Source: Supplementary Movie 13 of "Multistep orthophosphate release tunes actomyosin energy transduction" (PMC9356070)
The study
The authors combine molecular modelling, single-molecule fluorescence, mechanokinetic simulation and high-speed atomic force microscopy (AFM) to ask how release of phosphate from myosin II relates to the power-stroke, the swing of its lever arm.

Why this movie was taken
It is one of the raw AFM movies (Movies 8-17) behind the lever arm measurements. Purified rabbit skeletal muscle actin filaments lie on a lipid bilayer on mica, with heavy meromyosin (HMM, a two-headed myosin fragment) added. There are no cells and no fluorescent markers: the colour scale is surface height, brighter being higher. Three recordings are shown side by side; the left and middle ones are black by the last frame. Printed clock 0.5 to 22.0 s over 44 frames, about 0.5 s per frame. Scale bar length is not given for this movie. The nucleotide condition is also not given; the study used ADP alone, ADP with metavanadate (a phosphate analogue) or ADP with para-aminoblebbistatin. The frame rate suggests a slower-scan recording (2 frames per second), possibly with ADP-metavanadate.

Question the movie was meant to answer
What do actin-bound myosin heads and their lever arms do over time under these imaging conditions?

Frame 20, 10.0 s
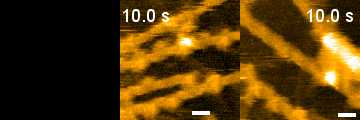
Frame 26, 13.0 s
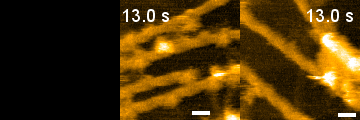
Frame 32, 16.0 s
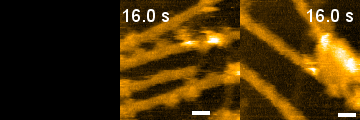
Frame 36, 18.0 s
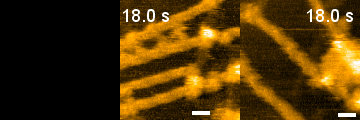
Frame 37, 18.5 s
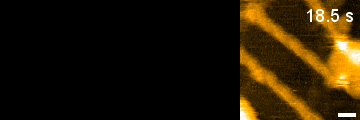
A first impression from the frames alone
Possible handover of one attachment from the upper filament to the second filament. The stub on the upper filament is among the longest-kept features (early scans to about 13.0 s). By 14.0 s its stretch of filament looks smooth, while streaked mobile material lies across the gap at 14.0-15.0 s. A compact tall peak stands there at 15.5-16.0 s, at the site where tall protein at 7.5-10.0 s had looked joined to the stub. The notes treat the two peaks at 15.5 s mainly as following loss of the first-site protein. The stub is a second possible source, which would explain why one lost peak gives two new ones. Inference: a two-headed HMM could let go of one filament while its other head keeps the molecule local, then bind firmly to the neighbour. The identity of the protein and continuity between scans are not resolved.

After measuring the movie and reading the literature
Myosin bump moved or left; handover not shown
In one recording a bump left its place on an actin filament while material appeared about 30 nm along the same filament, and in 4 of 6 cases tall objects appeared on the neighbouring filament while the bump was still in place, so a handover between filaments is possible in this one event but not shown.

The decisive tests, raw heights, faster scans of this field and single-headed S1, cannot be run on this movie. What follows rests on one event.

The proposal was that a myosin fragment let go of the upper actin filament and was caught by its neighbour, explaining why one lost tall object was followed by two. The ingredients are visible: a stub, an apparently smooth stretch, streaks across the gap at 14.0-15.0 s, and two tall peaks at 15.5 s.

The stub's site empties at 13.5 s. In that scan the adjacent stretch of the same filament brightens and stays bright, and the edge moves about 30 nm while two landmarks stay within two pixels. The upper filament was therefore not cleared. A simple slide is not proven either: the adjacent gain is 41% of the loss, and that stretch was already occupied in 8 of 26 earlier frames with the stub in place.

The peaks come four scans later. The gain at 15.5 s, about 405 units, is 2.6 times the local loss, and clipping makes it a lower limit. AFM volume is not mass, but a 106-142 unit stub does not account for a 289-unit peak.

The recording holds its own control. Tall objects began at the two sites six times; in 4 of 6 the stub stayed in place. One of those times, 7.0-8.0 s, reproduces the later sequence: the first-site peak vanishes and signal appears at both other sites, briefly at the right-hand one. A second peak thus needs no stub.

Some measurements favour handover. The streak at the middle site begins one scan after the stub leaves, and the two gains (59 and 102) roughly match the 144 lost. At 15.5 s the displaced stub dims as the gap brightens. The stub also dips at 10.5 s when a tall object moves. A partial transfer remains possible at about 15%.

The ordinary reading is loosely held myosin, or small clumps, leaving, rebinding and exchanging, perhaps nudged by the tip. In Movie 8, without vanadate, one tall projection similarly moves about 33 nm along its filament while a landmark stays. Identity and cause are inference.

The authors warn that heads in ADP-vanadate can detach, change position or be replaced. They do not describe this event, and the AFM figures I viewed do not plot it. Detachment, weak search and rebinding are reported in engineered filaments. I found no printed inter-filament handover; this movie does not establish one.

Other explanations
R1. Handover, whole or partial (~18%). For: x187 signal rises one scan after the stub loss (9 to 112) and 59 + 102 roughly equals the 144 lost; at 15.5 s the displaced stub dims (0.94 to 0.66) and the gap beside x187 brightens (0.69 to 1.08). Against: material remains on the upper filament through 18 s; the compact peaks come 2.0 s after the stub loss; the stub (106-142) cannot make the 289-unit peak alone; 4 of 6 onsets needed no stub loss. Cause untested.
R2. Tip pushing along the fast x axis (~15%). For: horizontal streaks, moves mainly along x. Against: moves go both ways and many features persist. Not tested; no force variation available.
R3. New protein from outside the scan as sole cause (~10%). For: volume gain exceeds loss; the vanadate protocol states no rinse after HMM addition. Against: sites are reused.
R4. Drift, repeated frames or contrast rescaling (<2%). Landmarks <=2 px, no repeated frames, normalised heights. Contrast scaling and clipping do limit volumes.

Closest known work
Nearest: PMC9356070 (source, opened): says HMM heads may detach, change position or be replaced, chiefly in ADP-vanadate. Left as new: only the unreported single example here, not a new behaviour.
PMC6881340 (passages opened): high-speed AFM and particle tracking; heads dissociate, search weakly and rebind. Differs: engineered thick filaments with ATP.
PMC5071871 (passages opened): HMM relocation on actin inferred at low ATP; transient S1 binding by high-speed AFM. Differs: ATP, no transfer between filaments.
PMC9610768 (passages opened): transient binding of another actin-binding protein at 2 fps.
PMC4256461 (passages opened): myosin V review; passages read contain no myosin II handover.
PMC11358558 (not opened, abstract only): two-headed binding review.
Source reference 50 (HMM between filaments with ATP) was not found in the archive.

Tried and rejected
Phase correlation underestimated the ~15 px filament drift; a line fit was used. RGB-sum height replaced by green channel. Actin-pitch test of knobs inconclusive (autocorrelation at most 0.35), so no claim on helical sites. Generic blob counter unreliable in Movie 8, not used for rates; a targeted profile was used instead (frame 40 shifts in y and was not used). Movie 16 seen in alternate early frames only; no rate. 'Stub simply slid' was narrowed after the adjacent site proved occupied in 8 of 26 earlier frames. Checks failed.

